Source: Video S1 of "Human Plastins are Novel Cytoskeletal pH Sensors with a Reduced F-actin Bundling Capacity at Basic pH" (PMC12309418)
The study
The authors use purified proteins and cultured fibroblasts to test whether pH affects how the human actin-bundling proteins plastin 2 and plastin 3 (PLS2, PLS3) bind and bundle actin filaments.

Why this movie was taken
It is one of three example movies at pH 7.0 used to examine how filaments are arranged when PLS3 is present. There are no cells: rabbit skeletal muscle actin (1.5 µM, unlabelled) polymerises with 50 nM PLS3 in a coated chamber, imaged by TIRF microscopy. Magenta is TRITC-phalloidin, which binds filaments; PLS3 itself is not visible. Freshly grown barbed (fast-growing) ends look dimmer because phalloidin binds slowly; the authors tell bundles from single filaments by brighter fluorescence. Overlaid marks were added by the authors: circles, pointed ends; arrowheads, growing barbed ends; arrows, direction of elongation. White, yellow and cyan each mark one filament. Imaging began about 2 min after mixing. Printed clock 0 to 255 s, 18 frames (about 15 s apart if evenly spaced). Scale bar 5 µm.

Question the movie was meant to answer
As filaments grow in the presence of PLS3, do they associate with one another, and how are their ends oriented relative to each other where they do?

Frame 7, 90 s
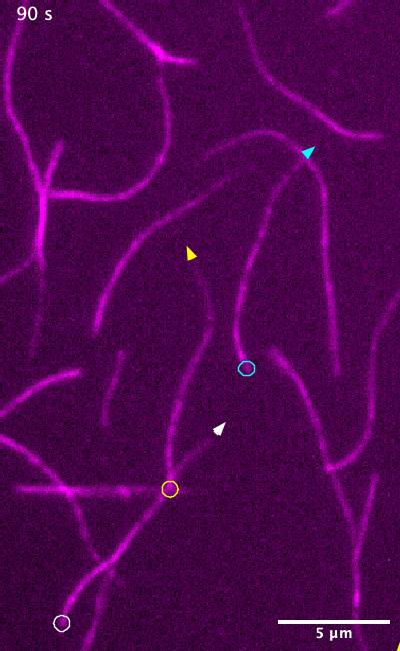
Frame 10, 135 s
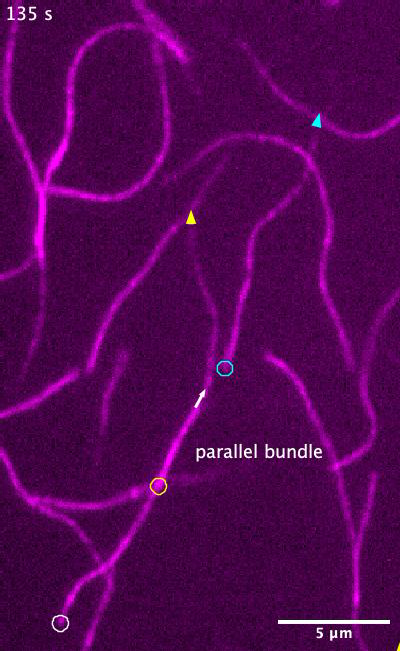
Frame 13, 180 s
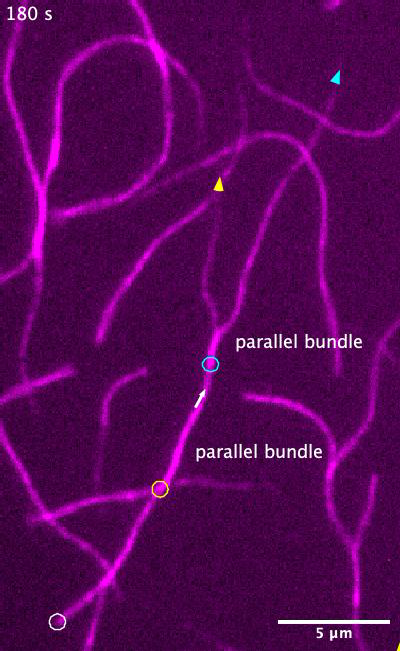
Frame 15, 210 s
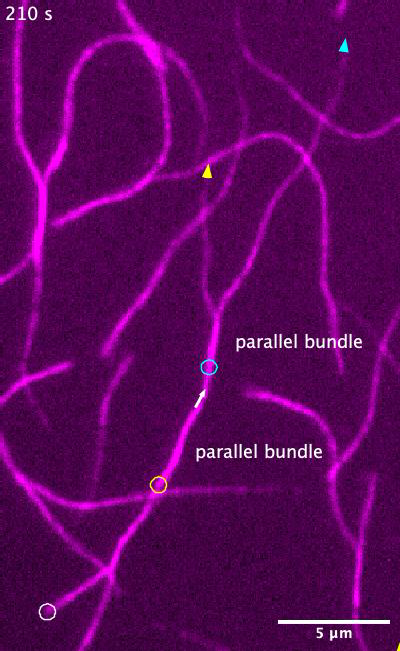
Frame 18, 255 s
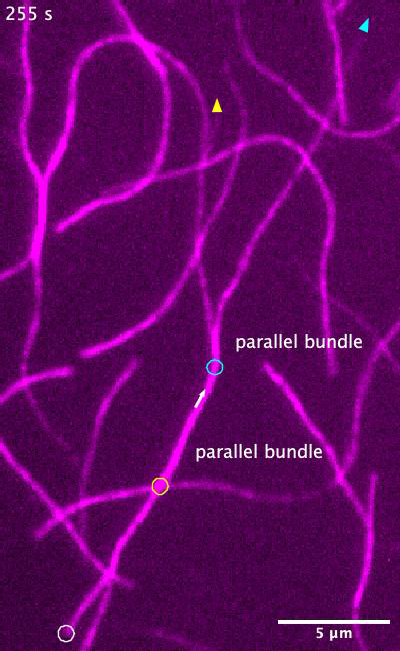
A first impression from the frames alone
Unmarked candidate antiparallel pairing: a leftward-growing barbed end appears to run along a filament of opposite polarity. Seen: the right-hand curved filament has a dim tip that advances leftward from 0 s, so that tip is its barbed end. The U-shaped filament had its dim tip on the other arm at 0 s, growing right and then up, so its blunt left end is probably its pointed end. The two meet at about 165-180 s. By 195-255 s the rounded bottom of the U has straightened into one smooth line continuous with the arriving filament, and its left arm looks brighter. Inference: the filaments have overlapped with opposite polarity and the flexible arm has been drawn into line, possibly by PLS3. The authors mark only parallel bundles here, so an antiparallel pair in the same field would make this a mixed outcome. The marked chain alone cannot show that. Simple crossing plus gradual phalloidin labelling could mimic it.

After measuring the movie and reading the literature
Unmarked filament contact looks like a shallow crossing
In a test-tube movie labelled as showing same-direction actin bundles, two unmarked filaments that probably point opposite ways meet and stay in contact, but a closer test shows the growing tip leaving at a shallow angle, so they may simply be crossing and not bound side by side.

Needed first: a PLS3-free movie, labelled PLS3 and explicit polarity marking. None exists here. The test that could be run, whether the contact differs from a straight crossing, came out mostly against pairing.

Actin filaments grow mainly from their barbed end. The first reader proposed that, in a movie marked only for parallel bundles, an unmarked filament runs head-to-tail along another and pulls it straight.

The opposite polarity is plausible. The arching filament's dim tip advances left, while the U-shaped filament is brightest at its left end and dim, and extending, at its right. By the authors' rule the dim growing tips are barbed ends. This is one pair, judged by labelling alone.

Pairing is not supported. After contact, extra light in the core of the U's arm covers only about 20 px (0.9 µm) in 4 of 5 frames and about 30 px in the fifth. A simulated straight, unbound crossing gives similar core signal. In 3 of 5 frames (15, 17, 18) the free tip is seen beside the arm, near its straight extension; the first reader listed leaving at an angle as a refutation. Frame 14 hints at bending onto the arm and frame 16 is nearly in line, so a brief bundle is not excluded (about 35%).

The straightening itself is real: the bow falls from 17.8 ± 2.3 px to 6-12 px in all six frames from 180 s. But it is present at 180 s, when no extra light lies on the arm, and its left end was sliding along a neighbouring bundle. Its cause is untested. The outer arm brightens only as expected from phalloidin labelling. In the authors' marked antiparallel bundle (S2) the same kind of profile shows bright signal along roughly 100-150 px, so a firm bundle would have been visible.

Even if real, the outcome would not be new. The paper states that PLS3 bundles are parallel, antiparallel or mixed and shows the last two in S2 and S3; Fig. 1G-I plots partial unbundling at pH 7.0. Cryo-EM found T-plastin (PLS3) joining filaments both ways with nearly equal frequency, as a review repeats. The authors offer S1 as an example and do not say that every contact in it is parallel. What remains is one ambiguous contact, probably a shallow crossing (about 60%), of low interest.

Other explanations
1. Brief, short antiparallel PLS3 bundle that frays (about 35%). For: frame 14 hint, frame 16 alignment, persistence; PLS3 does make such bundles (S2, S3). Against: tip splayed in 3 of 5 frames, core overlap only about 20 px, and straightening came before overlap. Methylcellulose crowding (0.6%) could give the same without PLS3.
2. Arm straightened because its left end slipped along the vertical bundle, not because it was pulled (about 60% as the cause of straightening; compatible with either reading). For: the end slides about 33 px and the arm is already straighter in frame 13 with no excess; a transient in frame 5. Against: it then stays straight.
3. Gradual phalloidin labelling alone (<3%). Against: the excess is local, z 5.5-7.5, and the free tip is directly seen.
4. The U's left end is barbed, giving a parallel contact (about 5%). Against: the right end is dim and extends in frames 1-2.
5. A third filament adds the signal (<5%). None is seen arriving at the contact.

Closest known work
Nearest: PMC12309418 (source, opened): same assay, with clear antiparallel and mixed PLS3 bundles in S2-S3 and unzipping measured. Different: this S1 pair is unmarked and is not shown to be bundled. PMC9478642 (opened at passages): cryo-EM shows T-plastin (PLS3) bridging filaments in parallel and antiparallel 'with nearly equivalent frequency'; static bundles, not growing filaments. PMC10046292 (opened at passages): review stating fimbrin/plastin crosslinks parallel and antiparallel arrays. PMC5404920 and PMC6557641: search abstracts only, fission-yeast fimbrin TIRF; polarity not checked. Left as new: nothing beyond one unmarked, ambiguous contact.

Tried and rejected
My first reading (short antiparallel overlap, 70%) was withdrawn after the straight-crossing model in a check. The wide-sum excess mixes in the adjacent filament. The steep crossings used as a control (peaks 15-20 px) are not matched in angle, so they do not exclude a shallow crossing. Two-Gaussian splitting also splits single filaments: rejected. Knee ratios drift before contact. Tip tracking after 120 s merges into the U. The straight-line fit depends on the fitting window, most in frames 15 and 17. A growth rate inside the overlap was not measurable. The marked S2 bundle was measured as a visible case: about 1170-1670 over roughly 100-150 px, against flanks of about 300-850.

